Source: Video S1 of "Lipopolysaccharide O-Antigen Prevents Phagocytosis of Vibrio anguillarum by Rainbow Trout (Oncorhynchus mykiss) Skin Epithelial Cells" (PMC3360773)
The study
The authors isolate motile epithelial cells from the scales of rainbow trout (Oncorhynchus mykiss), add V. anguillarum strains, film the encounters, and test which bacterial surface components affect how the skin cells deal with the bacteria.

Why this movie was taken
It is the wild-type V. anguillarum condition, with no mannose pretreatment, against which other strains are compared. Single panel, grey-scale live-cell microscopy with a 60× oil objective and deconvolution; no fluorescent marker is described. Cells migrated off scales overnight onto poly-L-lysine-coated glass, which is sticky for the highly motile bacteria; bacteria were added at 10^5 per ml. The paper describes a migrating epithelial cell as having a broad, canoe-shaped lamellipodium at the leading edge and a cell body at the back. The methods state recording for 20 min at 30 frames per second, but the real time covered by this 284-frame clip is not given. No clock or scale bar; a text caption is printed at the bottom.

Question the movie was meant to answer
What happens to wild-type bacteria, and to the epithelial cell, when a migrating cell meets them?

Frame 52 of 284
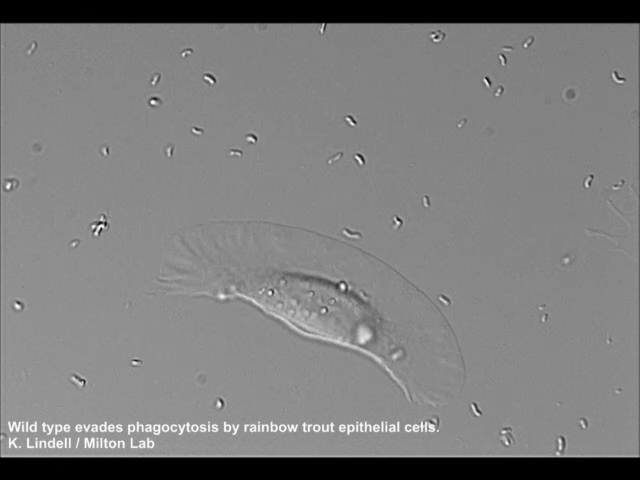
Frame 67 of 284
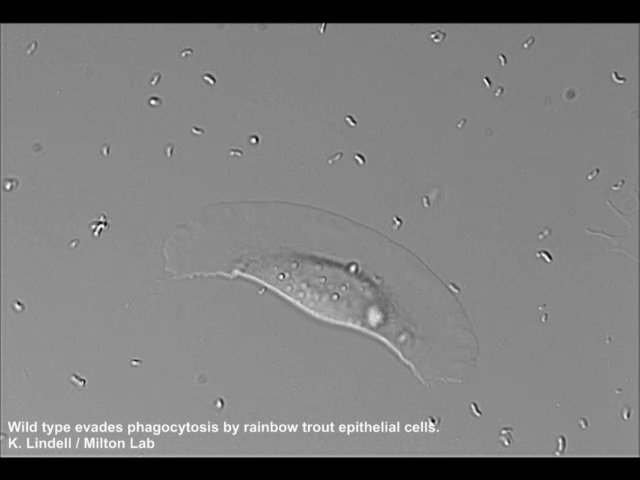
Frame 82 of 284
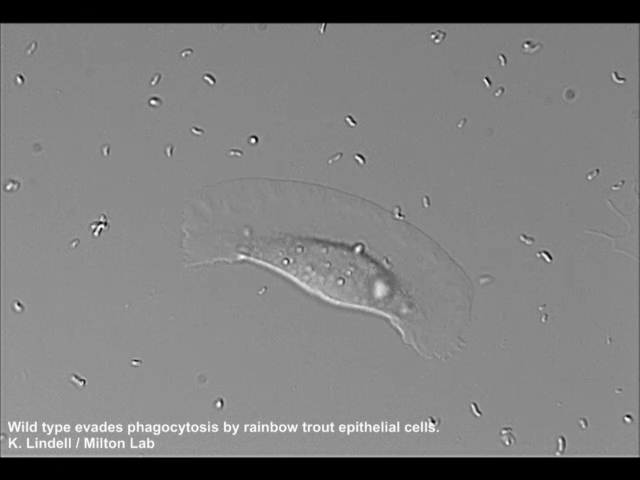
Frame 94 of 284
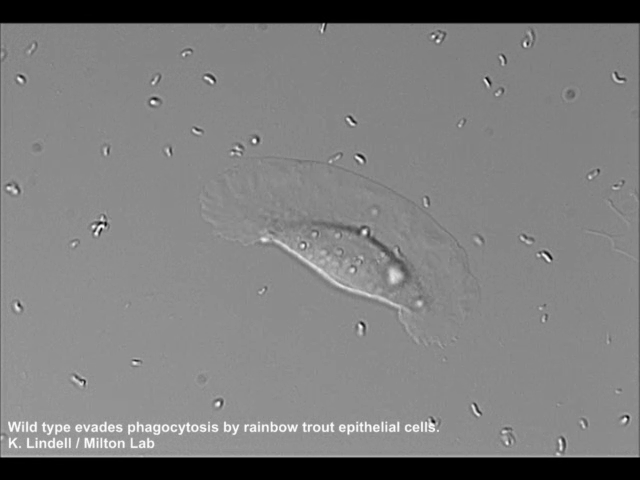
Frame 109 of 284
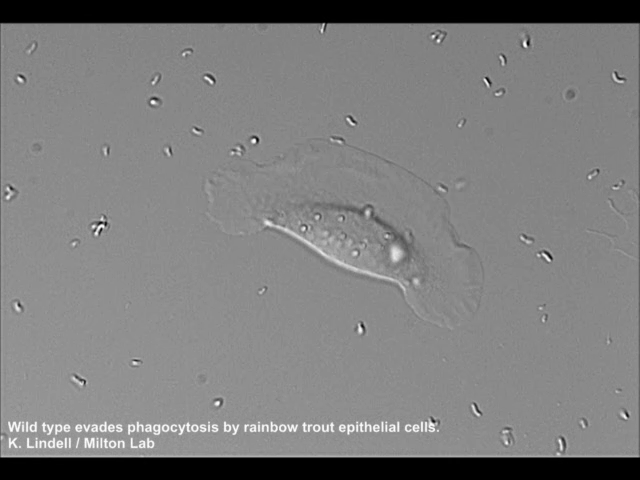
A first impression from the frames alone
Rods that had sat still on the glass leave soon after the membrane edge touches them. Seen: the curved rod ahead of the cell holds one place from frame 1 to about 57. It lies along the edge at 65 and is gone at 67. The rod beside the flank is fixed until 57, shifts with the edge at 65 to 73, then is clear and blurred at 81 to 82. The pair is in place to 73, swings upright at 81 to 82 and is gone by 89. A further rod holds to 97 and is displaced by 105. Bacteria out of the cell's reach mostly keep their places over the same period. Inference: contact may loosen the adhesion or trigger swimming, for example by mechanical peeling, fluid squeezed ahead of the edge, or a bacterial surface-sensing response. That would be an active or mechanical escape at the rim, separate from any block to engulfment. The background mentions no contact-triggered detachment.

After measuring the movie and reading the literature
Crawling fish skin cell knocks bacteria loose
In this one movie, 13 of 15 bacteria or clumps that had been sitting still on the glass were shifted, usually about four frames after the crawling skin cell's front edge reached them, and 10 of these then vanished from view, which the source paper already describes in words.

The cause proposed by the first reader cannot be tested with these movies: there are no non-motile bacteria, fixed bacteria or beads. What can be checked is the event, and it is real and already described in the source paper.

In Video S1, which shows one cell, 13 of 15 resting rods or clumps followed at the advancing front lost their place, with a median of 4 frames from contact read by eye. Ten of the 13 then disappeared from view. The others had different fates: one lingered at the rim, one was carried along it and left on the glass, and one seems to have been drawn inside. Two of the 15 were crossed by the entire cell and never moved, and one clump took 24 frames. Two other rods left without any contact. So contact usually loosens bacteria here, but it is not strictly sufficient or necessary, and 'leave' holds for 10 of 15.

The background rate is lower. In S1 12 of 14 objects on the cell's path were lost against 2 of 11 far away (p = 0.001). Far losses were 0/26 in S6, 0/15 in S2, 0/18 in S4 and, after correcting for drift, 2/45 in S7. The path count is approximate: in S6 14 of 19 were lost, but 4 of the 5 kept appear never to have been reached. In S7 20 of 23 were lost after correction.

The simplest reading is mechanical. Rods turn with the edge or ride on it before they vanish. In S7, an O-antigen mutant meeting mannose-treated cells, rods also vanish at the rim. In S3, the same mutant with untreated cells, some move back over the lamella. Whether strains differ in being held rather than in being loosened is inference. Abrupt disappearances and a blurred lifted rod in S6 fit swimming after release, and a touch-triggered response is not excluded.

The paper states that cells displaced bacteria 'from the surface so that they swam away or to the side', and that some were migrated over undisturbed; the Figure 1 legend agrees. The nearest other paper opened, PMC3791455, shows macrophage lamellipodia lifting attached E. coli before engulfment. What remains new is a count and a delay.

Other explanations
1. Contact triggers the bacterium's own swimming (surface sensing). About 15%. For: abrupt disappearance; motile strain (paper). Against: rods are turned or carried by the rim first and 2 of 15 do nothing. Needs a non-motile control, which does not exist here.
2. Fluid squeezed ahead of the edge. About 8%. Against: in the close-ups rods hold still until the edge line reaches them. No flow was measured.
3. Background detachment. About 2%. For: two uncontacted losses in S1. Against: far losses 2/11 in S1, 0/26 in S6, 0/15 in S2, 0/18 in S4, 2/45 in S7; S3 has only 2 far rods and tests little.
4. Rods pass under or onto the sheet and only look lost. About 5% as the main account. It is true of 2 crossed rods and one seemingly drawn in; a defocused rod on top of the lamella could be missed.

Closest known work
PMC3360773 (source, opened): the same movie and the same statement; only the counts and delays here are additional. PMC3791455 (opened at passages): macrophage lamellipodia push under surface-bound E. coli and break the adhesion; similar lamellipodial lift-off, but it requires filopodial hooks and ends in engulfment. PMC12748573 (opened at passages): infected salmon keratocytes in 3D; no contact-triggered release in those passages. PMC12462119 (opened, keyword search without match). PMC3174259 and PMC4275903 (search openings only): motility and phagocyte contact. What is left as new: a count and a delay for an event already reported.

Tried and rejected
Drift or splicing as cause in S1: rejected (only a jump and two repeated frames at the very end). First all-movie count gave no output, rerun as a check. S7: narrow search gave path 23/23 and far 34/52 lost; slow drift of about 4 px caused false losses. Wide search gives path 20/23 and far 2/45; the p value printed for S7 in a check used the uncorrected 23/23 and is not quoted. S6 path 14/19: 4 of the 5 kept are a group the cell does not visibly reach in the overview frames, so the path classifier overcounts. In S6, S7 and the mutants, loss on the path is not by itself release. The earlier hand correction in S1 was made after seeing the result. The decisive tests of cause could not be run.

